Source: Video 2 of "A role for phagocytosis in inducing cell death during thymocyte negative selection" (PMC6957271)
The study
The authors overlay labelled T cell receptor transgenic mouse thymocytes on living thymic slices, with or without the antigen they recognise, and study how thymic phagocytes relate to the fate of the thymocytes.

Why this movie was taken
It is the second example from a model of tissue-restricted antigen. OT-I thymocytes, depleted of mature CD8 single positives, recognise ovalbumin, which the RIPmOVA slice expresses in a subset of medullary epithelial cells. Thymocytes carry SNARF (red, cytosolic, lost when membrane integrity fails) and Hoechst (blue, nuclear, brighter with apoptosis-associated chromatin changes). LysMGFP marks host cells including subsets of macrophages and dendritic cells (green). Two-photon volumes, shown as one boxed 3D view, were scanned every 30 s for 30 min, after 6-10 h of culture according to the general text; the details are taken from the text and Video 1, as this caption is brief. No printed clock. Scale bar 10 µm.

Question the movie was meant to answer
How do the thymocytes and GFP-expressing cells behave relative to each other, and do the dye signals of any thymocyte change over time, and where?

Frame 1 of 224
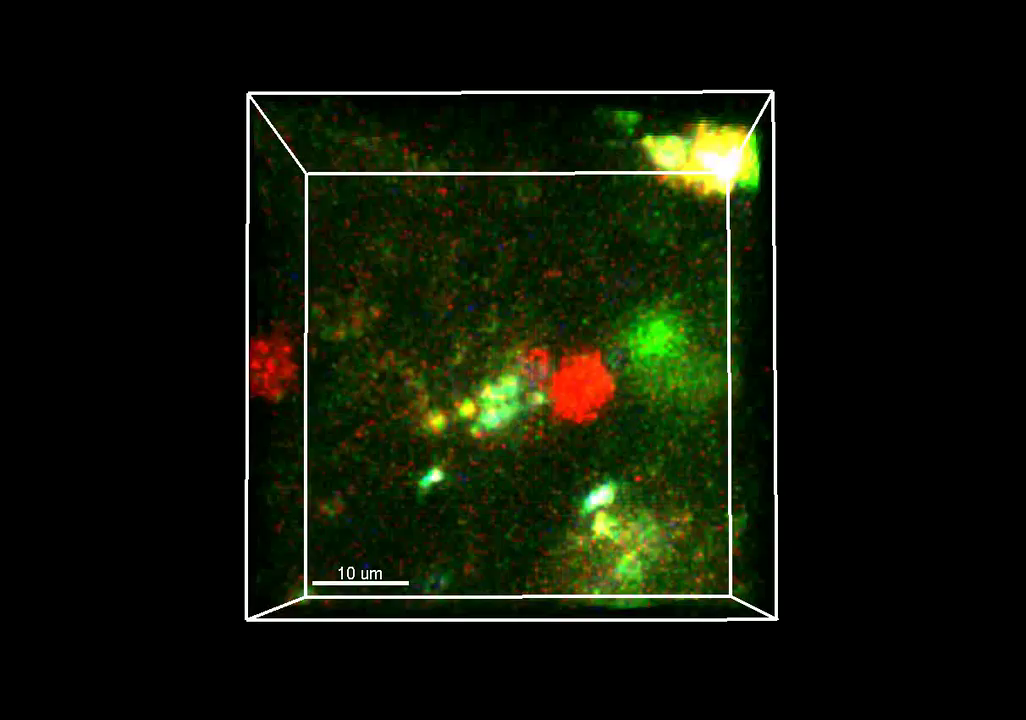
Negative selection removes thymocytes whose receptors bind self-antigen too strongly. Here, OT-I thymocytes crawl through a slice in which a subset of medullary epithelial cells makes ovalbumin. They may meet it on those cells or, as other work shows, on dendritic cells that have acquired it. Strong receptor signalling can trigger apoptosis, and phagocytes clear the corpses, usually after dying cells expose phosphatidylserine. The movie asks whether a phagocyte arrives only after death or is already in contact when death begins. Condensing chromatin should raise Hoechst, and failing membranes should release SNARF.

At the start, one thymocyte in the middle of the volume is bright with SNARF, so its membrane is still holding the dye. It is compact and roughly 7 µm across, with no evident Hoechst brightening, so nothing yet marks it as dying. A second, dimmer and patchier SNARF-positive cell lies at the volume's edge. A LysMGFP host cell sits a few micrometres from the central thymocyte; contact is not clear. On the thymocyte's other side lies a granular cluster with mixed signals, which could be a phagocyte holding earlier debris, or autofluorescent material.

A smaller body, about 4–5 µm across, sits between that cluster and the central thymocyte. It has a dim SNARF rim and a Hoechst signal several times that of the two free cells. It could be a thymocyte, or part of one, already held by a phagocyte and entering apoptosis, although overlapping granules may add to its Hoechst. GFP alone cannot distinguish macrophage from dendritic cell, and one frame cannot show whether any thymocyte is migrating or arrested.

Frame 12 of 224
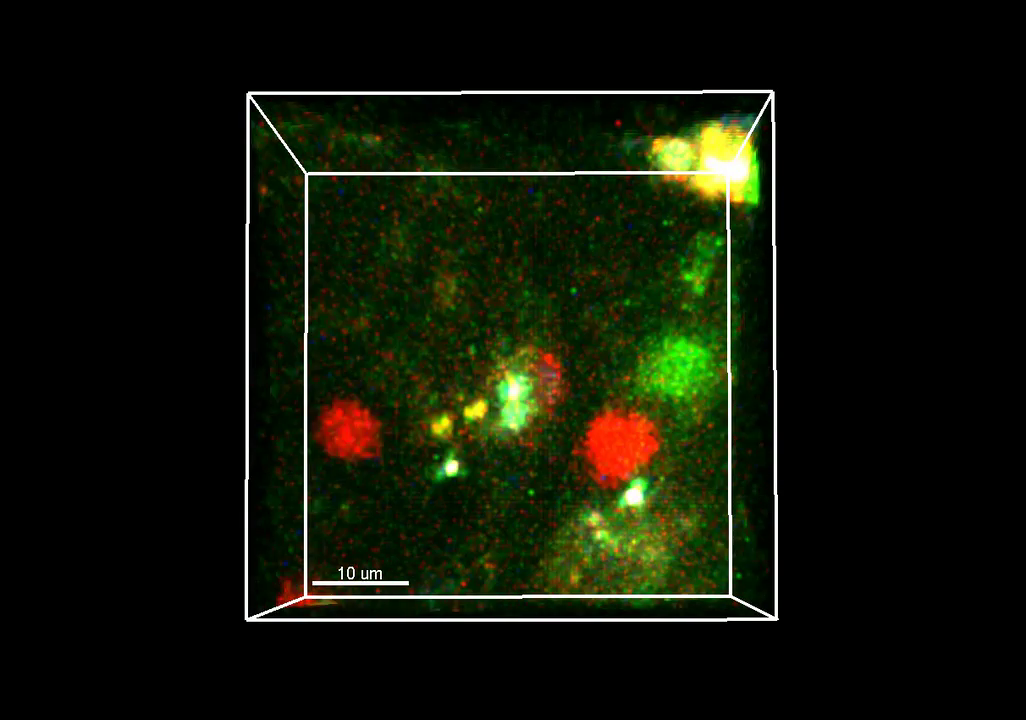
The central thymocyte is still crawling, so any antigen signal it has received has not fixed it in place. It moves about 2 µm per scan at first, then about 5 µm in the last one, well beyond the small drift shared by nearby granular bodies. It draws away from the mixed-signal cluster and leaves behind the small SNARF- and Hoechst-positive body that lay between them. That body stays against the cluster while both free thymocytes travel, so it is separate from them and appears to be held there. It still shows SNARF, which fits a thymocyte with a largely intact membrane in a phagocyte's grip better than the remnant of an old death, but it is small and overlaps the granules.

The second free SNARF-positive thymocyte has travelled roughly 10 µm inward from the volume's edge, showing that it too is motile. The rounded LysMGFP cell shifts as well, coming close to the central thymocyte before a gap reopens, so there is no clear sustained contact. The thymocyte now abuts a small bright body in projection, which may not be real contact.

Both free thymocytes retain SNARF without Hoechst brightening, so neither shows signs of death while they sample the medulla.

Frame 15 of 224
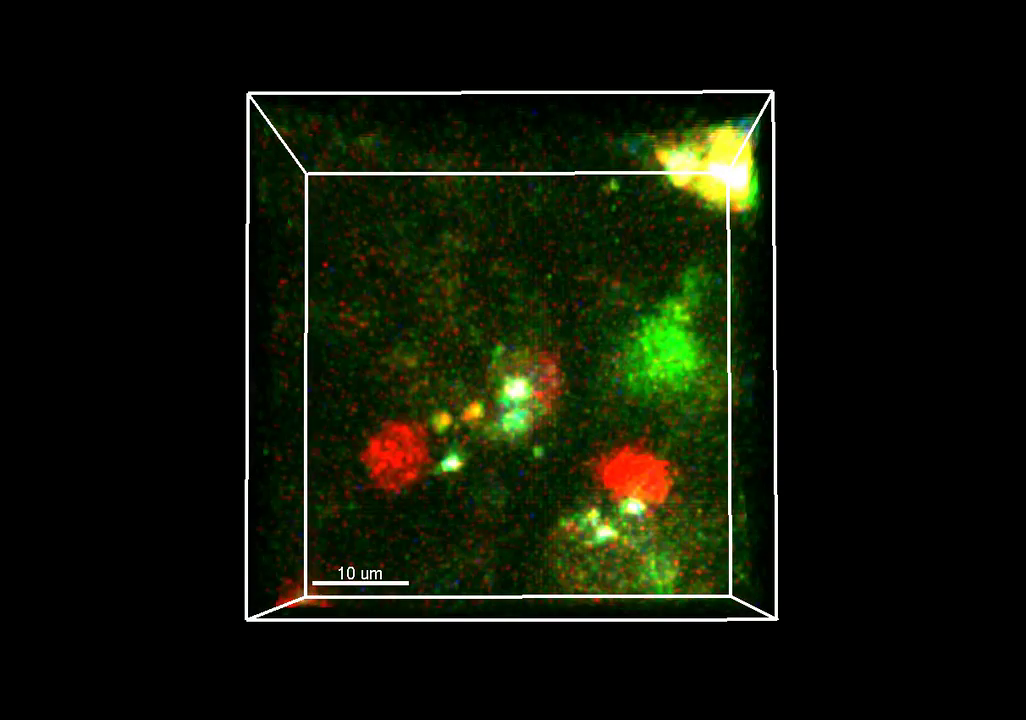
Both thymocytes are still migrating, so neither has made the stable arrest expected if strong antigen recognition held it in place. The entering thymocyte advances about 5 µm toward the granular bodies. If this interval is roughly one 30 s scan, that is fast, in line with the quick crawling reported for medullary thymocytes.

The central thymocyte shifts about 3 µm and changes from rounded to wedge-shaped, probably as actin reshapes its body. It moves away from the rounded LysMGFP cell, which shifts the other way, so the gap between them widens. Its trailing side, by direction of travel, faces that cell, while its front now overlaps the small bright body at the edge of a diffuse, granule-bearing, weakly GFP-positive area. That area could be a second phagocyte with ingested material, but autofluorescence or overlap in depth could look the same.

Both thymocytes keep their SNARF and show no Hoechst rise, so neither has visibly begun to die.

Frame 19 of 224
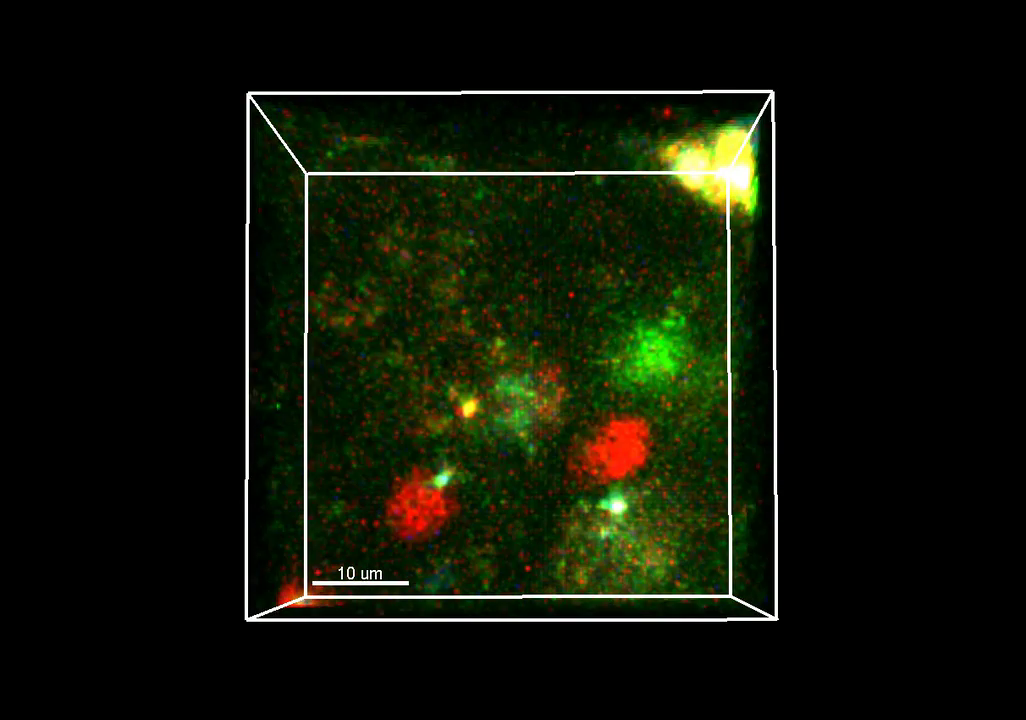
Both thymocytes keep searching rather than settling, and both change direction, as crawling T-lineage cells do when they sample tissue without a stable stop signal. The central thymocyte reverses by about 3 µm, leaving the small bright body it overlapped before and closing roughly half its gap to the LysMGFP cell, which itself moves little. That overlap was therefore brief, or only projection, and the thymocyte still shows no clear contact with the GFP cell.

The other thymocyte turns and travels about 6 µm past the granular bodies, and its edge now overlaps one of them. If these granules belong to a phagocyte, this could be a passing touch, but the cell body is not resolved.

Several bright bodies in separate clusters fade together, which suggests a depth shift rather than digestion of debris. The same shift could explain this thymocyte's slightly dimmer SNARF. Neither thymocyte shows a Hoechst rise, so there is no sign of death yet.

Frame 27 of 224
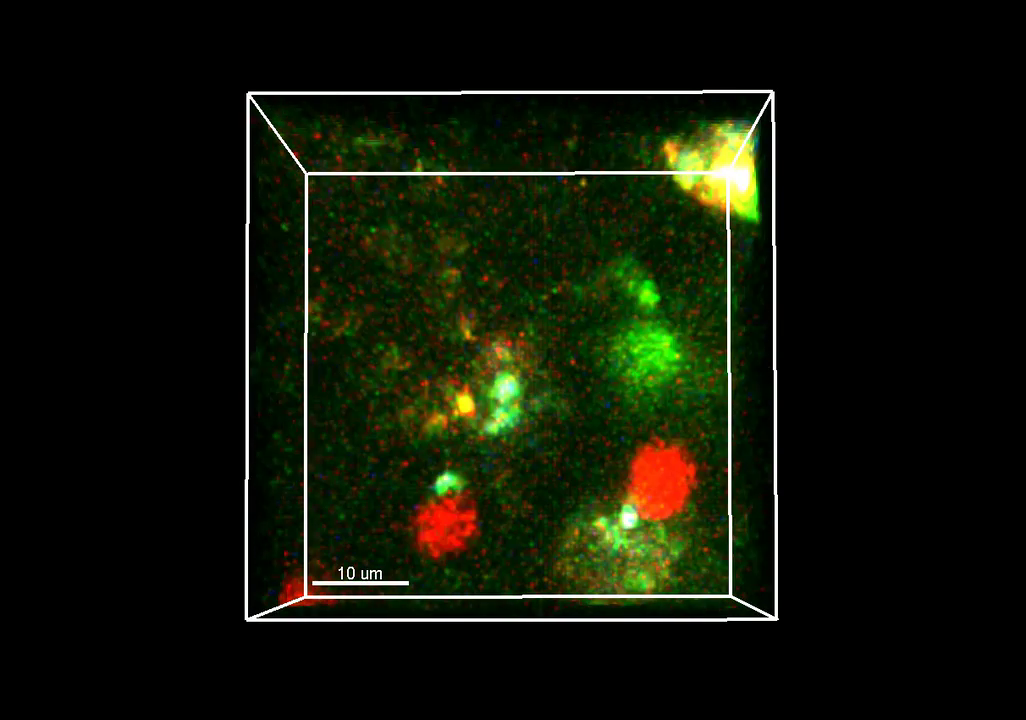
The central thymocyte returns to the granule-bearing, weakly GFP-positive area it left earlier, travelling about 6 µm away from the rounded LysMGFP cell. Its edge reaches the small bright body there and still abuts it at the end of the interval, so its contact with this area now looks repeated rather than a single passing touch. If the granules lie inside a phagocyte, the thymocyte may be probing that cell, although overlap in depth remains possible. Its rounder shape could mean that it is slowing, but this is too brief to call arrest.

The second thymocyte backs away from its neighbouring bright body, then swings back beside it, so it too is still motile. The LysMGFP cell stays put, while a GFP-positive projection, or part of another cell, appears on its side away from the thymocyte.

Separate granule clusters brighten again, supporting a depth shift rather than digestion. Both thymocytes retain SNARF without a sustained Hoechst rise, so neither contact is accompanied by visible death.

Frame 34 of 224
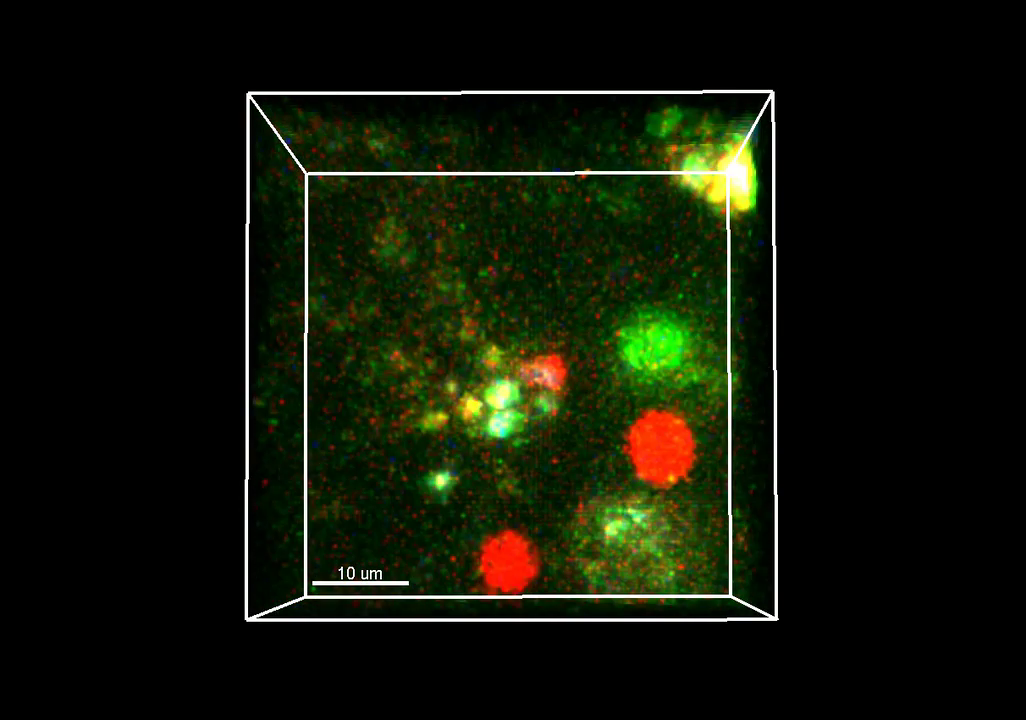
The two tracked thymocytes break off from the granular material they had touched, so neither contact has become a stable, antigen-driven arrest. The central one stays against the small bright body at first, then moves about 3 µm toward the LysMGFP cell. A gap of a few micrometres remains. The second travels about 7 µm from its bright body toward the border of the weakly GFP-positive area. Both are rounded, but they retain SNARF and show no Hoechst rise.

Beside the mixed-signal cluster, where a fainter patch lay before, a SNARF-positive body about 4 µm across with a pale, partly Hoechst-tinged side becomes prominent and persists. It did not come from either tracked cell. It could be a fragment of another dying thymocyte held by a phagocyte, or a thymocyte only partly in view; a depth shift may have exposed it.

The GFP-positive piece beside the LysMGFP cell separates and disappears from there, so it was more likely a passing cell or a retracting process than a stable projection.

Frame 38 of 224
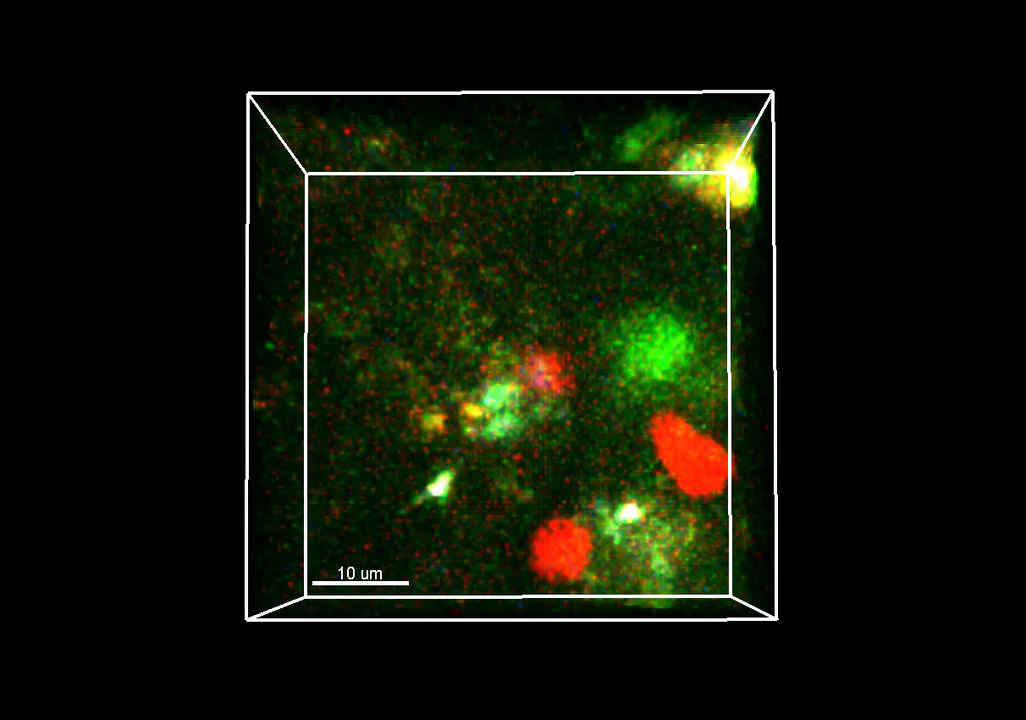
The central thymocyte polarises and resumes crawling, so its rounding was a pause rather than an antigen-driven arrest. It stretches from nearly round to about 11 µm long and shifts about 3 µm away from the granular cluster. The broader end faces the direction of travel. The narrow end, probably a trailing uropod, points back toward the LysMGFP cell without clearly touching it.

The second thymocyte stays compact but moves nearly 6 µm, bringing its edge to the border of the granule-bearing, weakly GFP-positive area. If that area is a phagocyte, this could be the start of contact, though overlap in depth remains possible. Both keep SNARF without a Hoechst rise, so neither shows visible death.

The SNARF-positive body by the cluster becomes dimmer and patchier. The cluster dims with it, while two separate bright bodies brighten, one now showing a thin process. A depth shift therefore explains this better than dye loss from a dying cell.

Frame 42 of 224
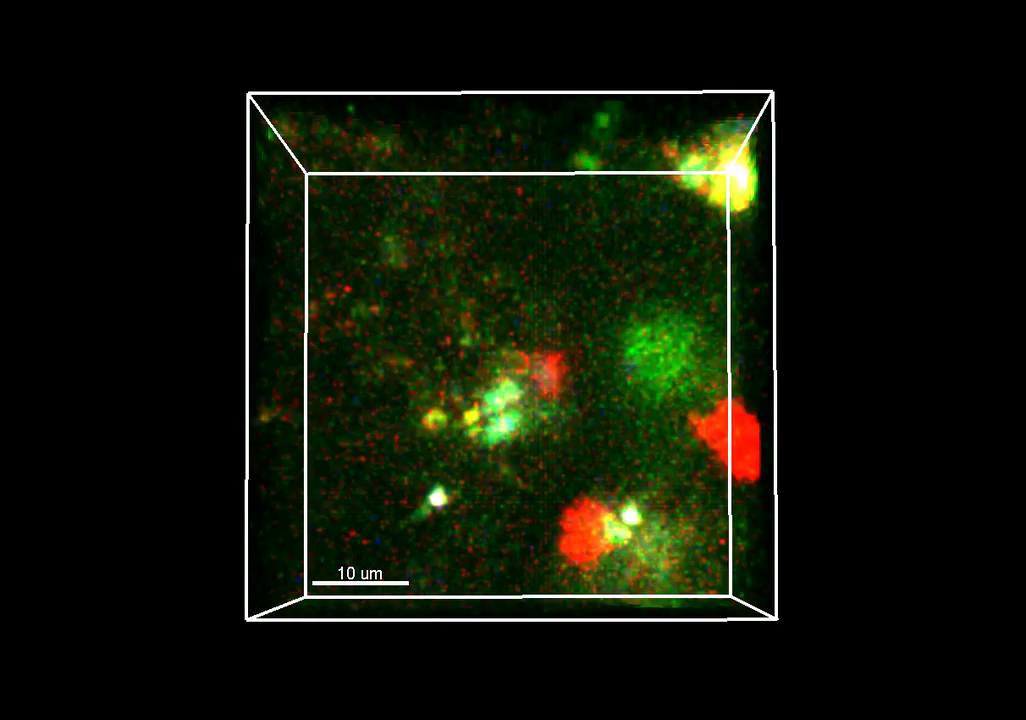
The second thymocyte advances about 3 µm into the edge of the granule-bearing, weakly GFP-positive area, following through on the approach seen before. Its near side now meets a granular, mixed-signal body beside the small bright one, with SNARF and GFP signals overlapping along the border. If this area is a phagocyte, the thymocyte may now be touching it directly; surface contact and projection overlap still look alike here. The granular body was only a faint patch earlier, so its brightening could reflect granules moving toward the contact or a change in depth. The thymocyte's SNARF stays strong and Hoechst does not rise, so any contact begins with a living cell.

The central thymocyte keeps crawling about 4 µm away from the granular cluster, its narrow, probable uropod trailing. It is now cut off by the edge of the volume, so its disappearance would mean departure, not dye loss.

The SNARF-positive body beside the cluster persists, further weakening the case for progressive dye loss there.

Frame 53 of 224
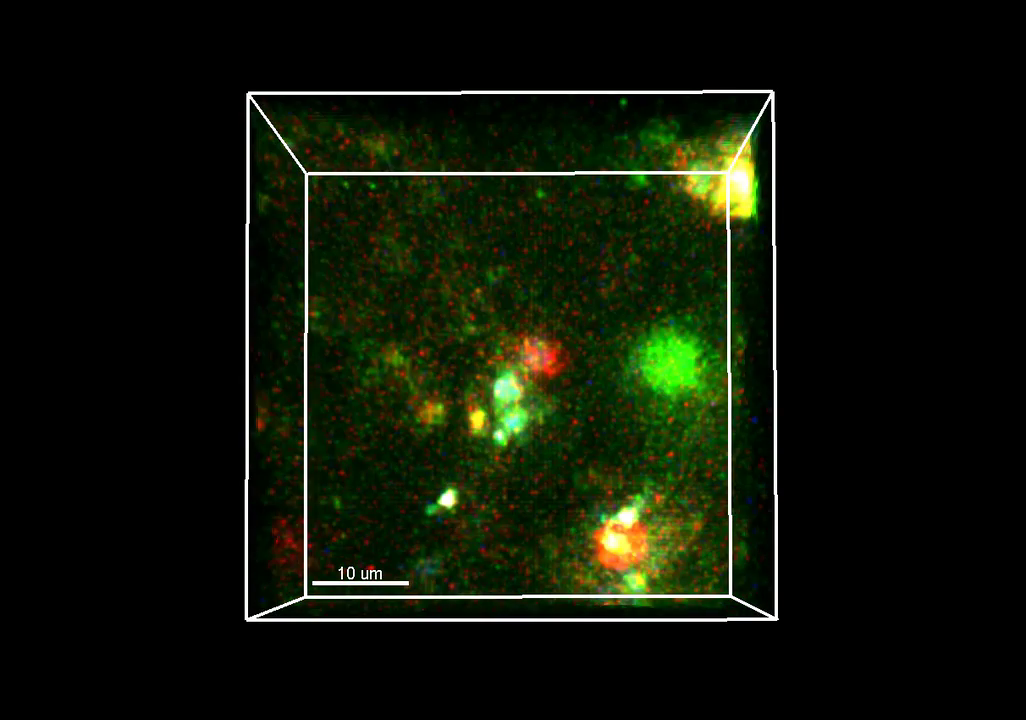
The second thymocyte moves from the edge of the granule-bearing, weakly GFP-positive area to within it, and contact with a phagocyte now looks more likely. After pausing at the border, it travels about 3–4 µm inward. Bright granules then overlie its body, leaving SNARF as a partial rim, while the small bright body abuts it and GFP-positive material appears on its far side. A phagocyte could be wrapping around or beginning to engulf it, but a thymocyte crawling over or under a granule-filled cell would look similar.

By the end it is rounder and more compact, about 5 µm across, with less uniform SNARF. This could be early shrinkage or masking by the granules. The pale patch over it matches the pre-existing granules, so it is not evidence of nuclear Hoechst brightening. Death is not established, and contact began while SNARF was strong.

The central thymocyte crawls out of the volume, its last visible sliver still SNARF-bright, so it leaves alive as far as the dyes show.

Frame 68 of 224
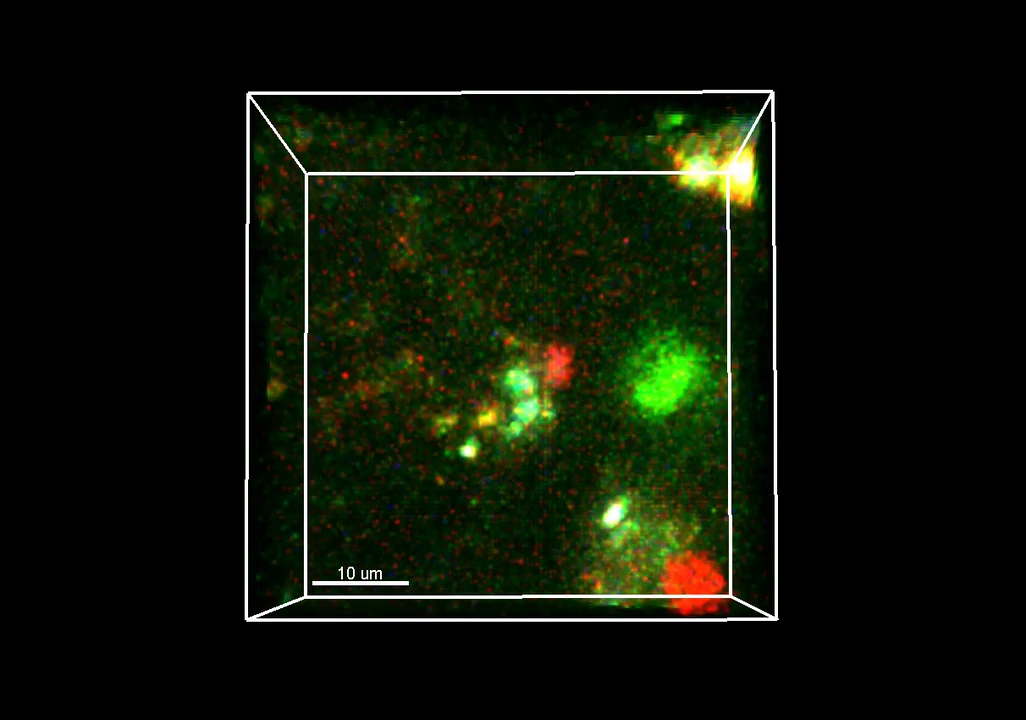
The second thymocyte crawls free of the granule-bearing, weakly GFP-positive area, so the possible engulfment in the last note did not happen. Its apparent shrinkage and broken SNARF rim were masking by the granules. It first shifts about 4 µm and emerges as a broad, SNARF-bright body about 8 µm across, then crosses roughly 7 µm to the area's other side. After pausing there with SNARF and GFP signals mixed, it moves about 5 µm to the volume's edge, again uniformly SNARF-bright with no Hoechst rise. Its membrane has held. The granules stay behind, as expected if they belong to a resident phagocyte, which the thymocyte probably scanned without being captured or stably arrested.

The rounded LysMGFP cell becomes broader and more irregular, possibly reorganising its cytoskeleton, but touches no tracked thymocyte. The SNARF-positive body beside the mixed-signal cluster narrows and loses its pale side yet keeps SNARF, so it shows no progressive death.

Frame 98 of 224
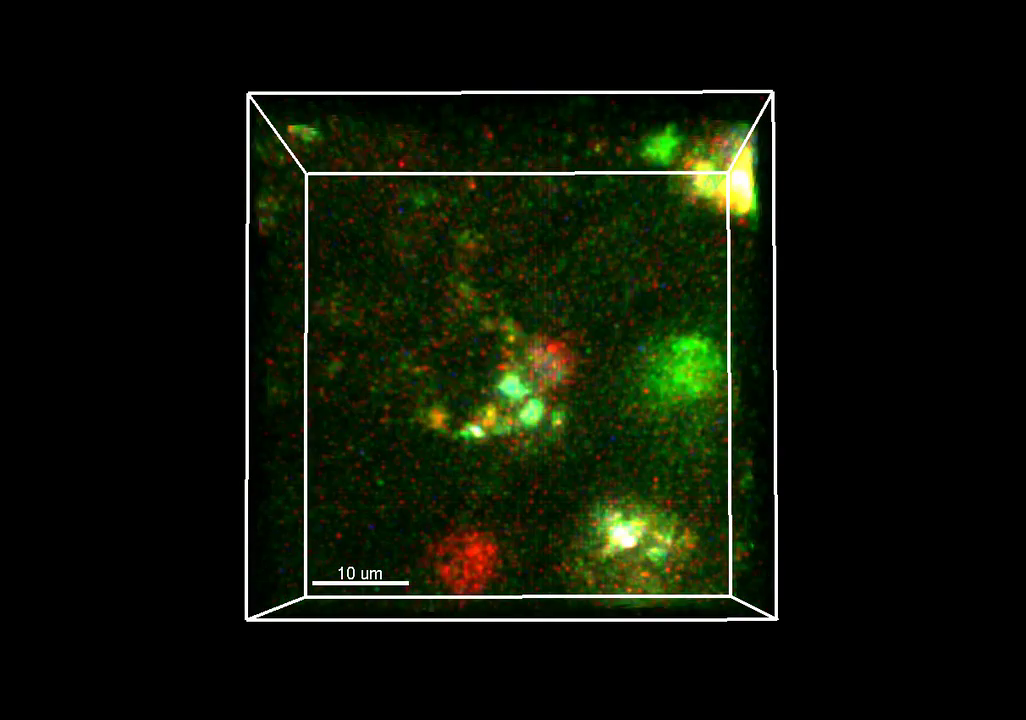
The SNARF-positive body held against the mixed-signal granular cluster now begins to lose its dye, so it is the likeliest dying thymocyte. It first brightens, widens to about 5 µm and takes on a pale, Hoechst-tinged centre. Over the last 2 min or so its SNARF falls by about a third and becomes patchy, while a bluish haze remains. The adjacent granules keep their brightness, so fading with depth is a less complete explanation than membrane failure. The body touches the probable phagocyte throughout this interval, so contact comes before the dye loss. Full loss and engulfment are not yet shown, and a fragment could look the same.

The second thymocyte instead leaves the volume, still strongly SNARF-positive. Another, dimmer SNARF-positive cell appears, lingers, then shifts about 4 µm as it brightens, probably by moving in depth.

In the weakly GFP-positive area, bright bodies separate and regroup without a thymocyte alongside, supporting vesicle traffic in a resident phagocyte. The rounded LysMGFP cell drifts away from the cluster and dims.

